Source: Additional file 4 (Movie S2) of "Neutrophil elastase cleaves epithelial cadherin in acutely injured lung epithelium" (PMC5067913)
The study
The authors ask whether neutrophil elastase (NE), a protease released by neutrophils, acts on the cell-cell adhesion protein E-cadherin in lung epithelium, using protein extracts, cultured cells, infected mice and patient lavage samples.

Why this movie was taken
It follows a living epithelial layer over time after purified NE is added. The cells are a confluent monolayer of the human bronchial epithelial line 16HBE. Before filming they were labelled with an antibody against the extracellular domain of E-cadherin and a FITC secondary antibody, so green shows the labelled E-cadherin. NE was used at 200 nM. Single panel, fluorescence only, 10X magnification. The methods give one image every 15 min for 6 h at 37 °C; the file has 20 frames, so its exact time span is unsure. No clock or scale bar is visible in the first and last frames. Companion movies show NE in bright field, NE preincubated with the inhibitor SLPI, and SLPI alone.

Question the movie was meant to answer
Does the E-cadherin staining, or the arrangement of the cells, change over time in the presence of NE, and if so how and where?

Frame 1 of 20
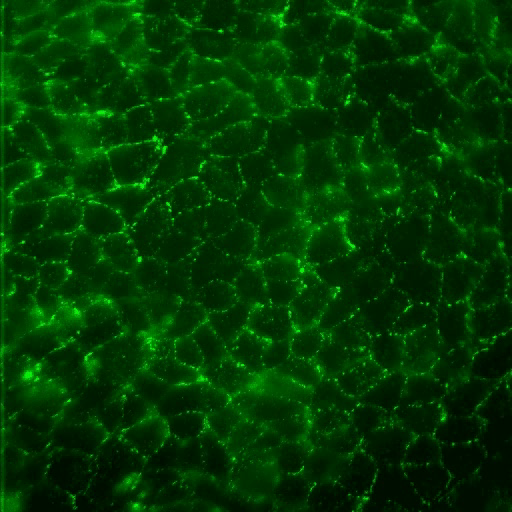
These human bronchial epithelial cells form a confluent sheet held together by E-cadherin, whose extracellular domains bind those of neighbouring cells across each contact while their tails link through catenins to actin. In airway epithelium this adhesion supports the barrier, and it is normally renewed by endocytosis, recycling and synthesis. Neutrophil elastase is a serine protease that could cut the exposed ectodomain, the part the antibody recognises. The label marks only E-cadherin that was accessible before filming, so newly made protein stays unseen, and signal could later fall through ectodomain cleavage, digestion of the antibody itself, endocytosis or bleaching.

At the start the sheet is still joined: E-cadherin outlines closely packed polygonal cells, neighbours share borders, and no clear cell-free gap is visible. Along those borders the protein appears as rows of puncta rather than smooth lines, with brighter accumulations at some corners where several cells meet. This may reflect natural adhesion clusters, clustering by the bivalent antibodies, or patchy antibody access to sealed contacts. Dots over the cell bodies are probably apical or already internalised E-cadherin. The hazy patches probably come from raised or overlapping cells out of focus, so they should not be read as stronger adhesion.

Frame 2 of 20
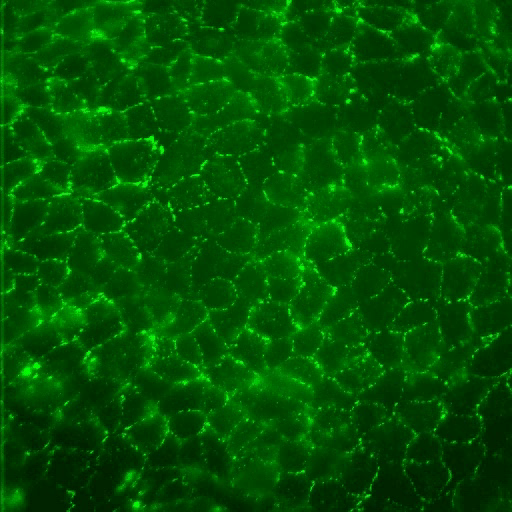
The sheet is still joined after this first interval. Most cells keep the same neighbours and no gap opens between them, so any elastase cutting so far has not removed enough E-cadherin to part the cells. Labelled E-cadherin stays on most borders while the cells shift and reshape slightly, as living, tension-bearing monolayers normally do. On several contacts the puncta now look like short, bolder dashes, and fine dots over some cell bodies are harder to see. E-cadherin clusters may be merging within the membrane as actin pulls on them or the antibodies crosslink them, but slightly sharper focus could give the same look.

A faint, even glow has risen over the whole sheet, including cell interiors. It is unlikely to be ectodomain released by elastase: the borders show no matching loss, and the companion sheet given SLPI without elastase brightens by a similar amount at the same step. A change in exposure or background is the simpler reading.

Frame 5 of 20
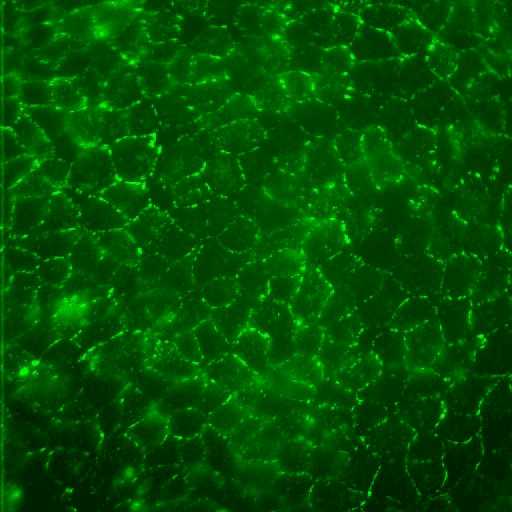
The sheet is beginning to part, contact by contact rather than everywhere at once. Right of centre, the puncta that crossed a cell group disappear and a smooth dark space takes their place by this frame. In the companion bright-field movie of this same field, cells there draw in over the same frames, beside a cell that was already rounded at the start. Smaller dark slits appear beside the bright E-cadherin corner at left and near the top. Elastase could be cutting enough ectodomain for actomyosin tension to part the weakest contacts, or loosening the cells' grip on the matrix so that they contract.

Elsewhere most cells keep their places and borders persist, some as short dashes or scattered dots. Nearly as much of the field still carries border label as at the start, so little E-cadherin may need to go before a contact fails. Dashes also form in the companion sheet with SLPI alone, so coarsening probably reflects antibody crosslinking or normal turnover rather than elastase.

At lower left, a hazy patch brightens early in the interval and persists. Bright field shows an elongated cell there collapsing into a refractile, beaded body, so it is probably dying rather than simply rounding up.

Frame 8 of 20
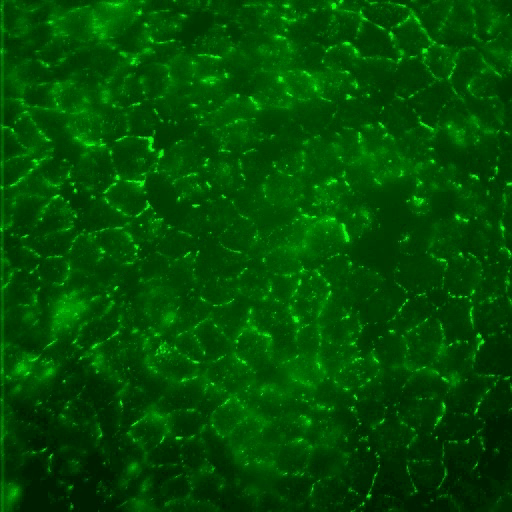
The sheet is coming apart where its contacts were weakest. Left of centre, the dark slit beside a bright E-cadherin corner widens about fourfold, to more than one cell's area, into a smooth, rounded space almost free of puncta. Right of centre, the dark space becomes larger. Matching bright field of this field supports real separation rather than stripped label: cells there are rounder, with thin fibres stretched across clear spaces. Such fibres are typical of cells that contract while still held at a few points.

If elastase has cut enough ectodomains, actomyosin tension could pull weakened neighbours apart. On the edge of the right-hand space, labelled E-cadherin remains as a thick bar, and the cell bordering the left one keeps a bold outline, so a retracting membrane may carry its remaining clusters with it. Cells toward the upper right still share clear borders, so the response stays local.

Because the spaces are darker than the neighbouring cells, at least part of the glow comes from cells rather than from label released into the medium.

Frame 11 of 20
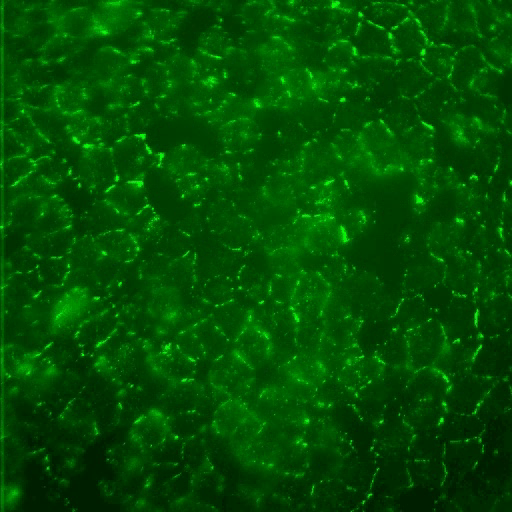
The sheet is now separating at more sites, and its cells pull inward as they lose hold of one another. A second smooth, dark area spreads abruptly just above the left-hand gap, nearly tripling in area, while smaller spaces widen near the top and at lower left. The large right-hand gap gains a pocket beside it, and the cell cluster above stands out with a more distinct edge. Several cells beside such spaces look rounder. Matching bright field of this field shows the same cells rounded and joined only by thin fibres across clear spaces, so these are real gaps and not simple label loss. Cells under actomyosin tension would round up once neighbours stop resisting, although weaker grip on the matrix could act in the same direction.

Between the two left-hand gaps, a bright E-cadherin strand persists, probably marking a surviving contact or clusters left on a retracting edge. The bold outline of the cell beside the lower gap is breaking into separate segments, consistent with continued cutting or internalisation. Cells toward the upper right remain joined in polygons, so adhesion is still failing locally.

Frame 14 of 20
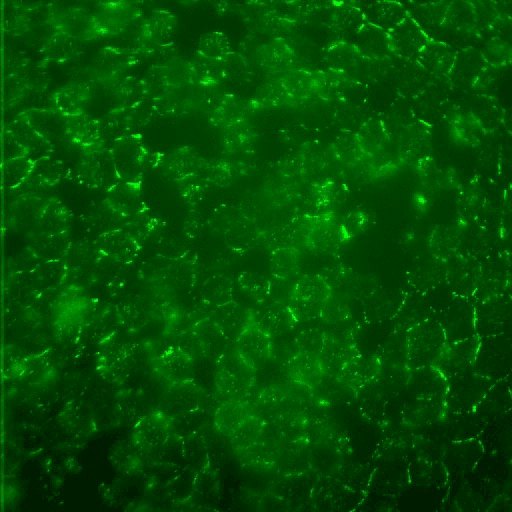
The sheet keeps separating by enlarging gaps it already has, and loosening now reaches the edge of its best-joined region. Near the top, two existing dark spaces merge around a cell that becomes round and dotted with E-cadherin, roughly doubling the opening, and the space at lower left grows by more than half. Cells retracting under their own tension, once released by neighbours, would produce both changes. The large right-hand gap grows little, perhaps because its bordering cells remain anchored to the matrix.

At the upper right, a few polygonal cells stay joined, while the borders below them look like scattered dots. To the left, one cell's nearly closed ring opens into separate arcs, with some dots over the cell body. This fits continued ectodomain cutting, with surviving clusters dispersing or being internalised. This frame is softer than the ones before it, however, and outlines fade together, so the dots overstate how much E-cadherin has gone; the smooth dark spaces are firmer evidence.

Long borders survive toward the lower right, so contacts still differ in how long they resist.

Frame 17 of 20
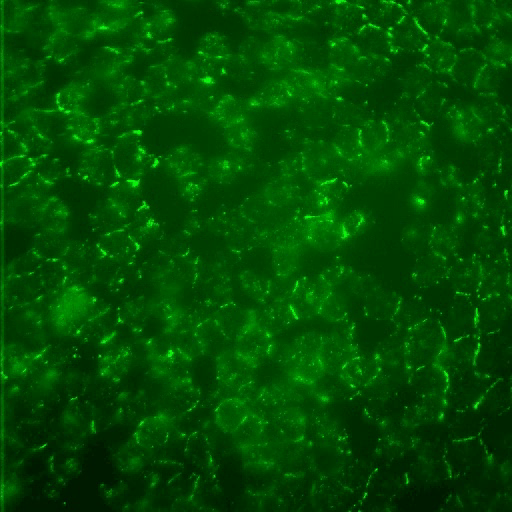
The sheet keeps loosening, mostly by widening weak sites and isolating cells already partly freed. At left, a dark space below the cell with the bright E-cadherin corner more than doubles in area and becomes rounder. Just to the right of the left-hand gaps, neighbours that formed a continuous dotted patch now stand as separate rounded clumps with darker space between them. Right of centre, the large gap joins the pocket beside it around a small, brightly labelled cell, which in the matching bright field is round and held by thin fibres. All three fit cells contracting as their remaining contacts give way.

Some contacts resist: the bright left-hand corner and long lower-right borders persist, perhaps because dense clusters shield their ectodomains from elastase. One nearby lower-right border thins to dots, so resistance is uneven. In bright field a cell near the lower-right corner breaks into refractile blebs within this interval, so a few cells are probably dying as others merely round up.

Focus softens, then sharpens within this interval, and several outlines return with it. The dark spaces persist through that change, making them firmer evidence of separation than the fading puncta.

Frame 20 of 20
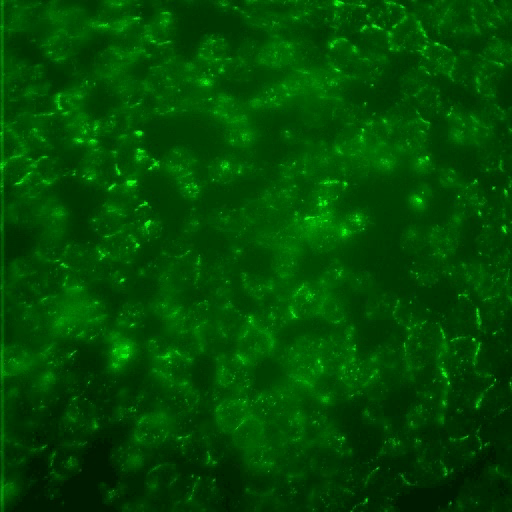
The sheet ends partly dissociated, with loosening still under way cell by cell. The clearest event is abrupt: at lower left, a dotted cell beside a short E-cadherin bar becomes a compact, bright, hazy mass within one frame and then stays that way. The companion bright-field movie of this same field shows this cell flat and spread, then suddenly covered in refractile blebs and tethered by thin fibres. It is therefore probably dying, not dividing or simply rounding, although no death marker was used. Below centre, a rounded dark space grows by about half, and at the lower right a dark space lengthens beneath the long borders, while the older large gaps barely grow.

Right of centre, two facing E-cadherin arcs fade to dots but partly return when focus sharpens, and even the long lower-right borders are softer at the end. Their fading is thus weak evidence of loss.

Overall, separation is patchy and outlasts every focus change. It fits elastase weakening adhesion. In the companion where elastase was preincubated with SLPI, most of the sheet stays outlined and joined, which supports a need for protease activity. Neither movie can separate ectodomain cutting from antibody digestion, internalisation or loss of matrix grip.

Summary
Bronchial epithelial cells hold their sheet together by binding E-cadherin ectodomains across each contact, while actomyosin pulls inward on those junctions. Elastase could shift this balance by cutting exposed ectodomains; it cleaves recombinant E-cadherin in vitro (PMC9114116). Times assume 15 min per frame; if 20 frames span 6 h, they run about a quarter later.

At frame 1, labelled E-cadherin outlines a joined sheet of polygonal cells as rows of puncta. By frame 5 (about 1 h), a gap has opened right of centre and slits have appeared at left and near the top. Gaps widen by frame 8 (about 1 h 45 min) and multiply by frame 11 (about 2.5 h) as neighbouring cells round up. Two spaces merge near the top by frame 14 (about 3 h 15 min), and the right-hand gap joins its pocket by frame 17. At frame 20 (about 4 h 45 min), rounded cells and fragments of border dominate, but some contacts persist at the upper and lower right. The companion bright-field movie shows this same field frame for frame and confirms the gaps, rounding and stretched fibres.

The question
Yes, both change during NE exposure, but not in step. The cells change from a packed sheet to rounded clumps around real gaps, first right of centre and at left (frames 5–11), then more widely (frames 11–20). The area carrying border label hardly changes by frame 5 and falls mainly after frame 13: it is about a quarter lower at frame 19 and about 40% lower at frame 20, where softer focus exaggerates the loss. Contacts at the upper and lower right last longest.

With NE preincubated with SLPI, most of the sheet stays outlined and label area falls only about 6% over 49 frames, so the widespread loss probably needs protease activity. Not every change does: with SLPI alone, borders also break into dashes and one patch develops dark spaces. There is no untreated movie, and the movie cannot separate ectodomain cutting from antibody digestion, internalisation or loss of matrix grip. Elastase also degrades fibronectin (PMC3996324), which could help cells round up.

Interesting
1. Gaps open while most border label is still present. Partial ectodomain loss may be enough for tension to part cells, or other targets such as desmosomal or matrix proteins may fail first. The order is clear, the cause is a guess. Blebbistatin, and a fibronectin-free substrate, would separate the two.

2. At left, a gap opens beside a bright E-cadherin corner that remains in pieces at frame 20. Label abundance may thus not predict local adhesion: the clusters may sit on one cell's free edge, or dense clusters may resist cutting. Mixing cells with differently tagged E-cadherin would show whether both partners remain, and Fab labelling would test antibody crosslinking.

3. A few cells probably die. One at lower left collapses by frame 4 and another turns bright at frame 18, and both become refractile, the second with blebs, in bright field. Elastase induces apoptosis in bronchial epithelial cells (PMC4267747), but these few cells cannot explain the many gaps. Confidence is moderate; annexin V or a caspase reporter would test it.

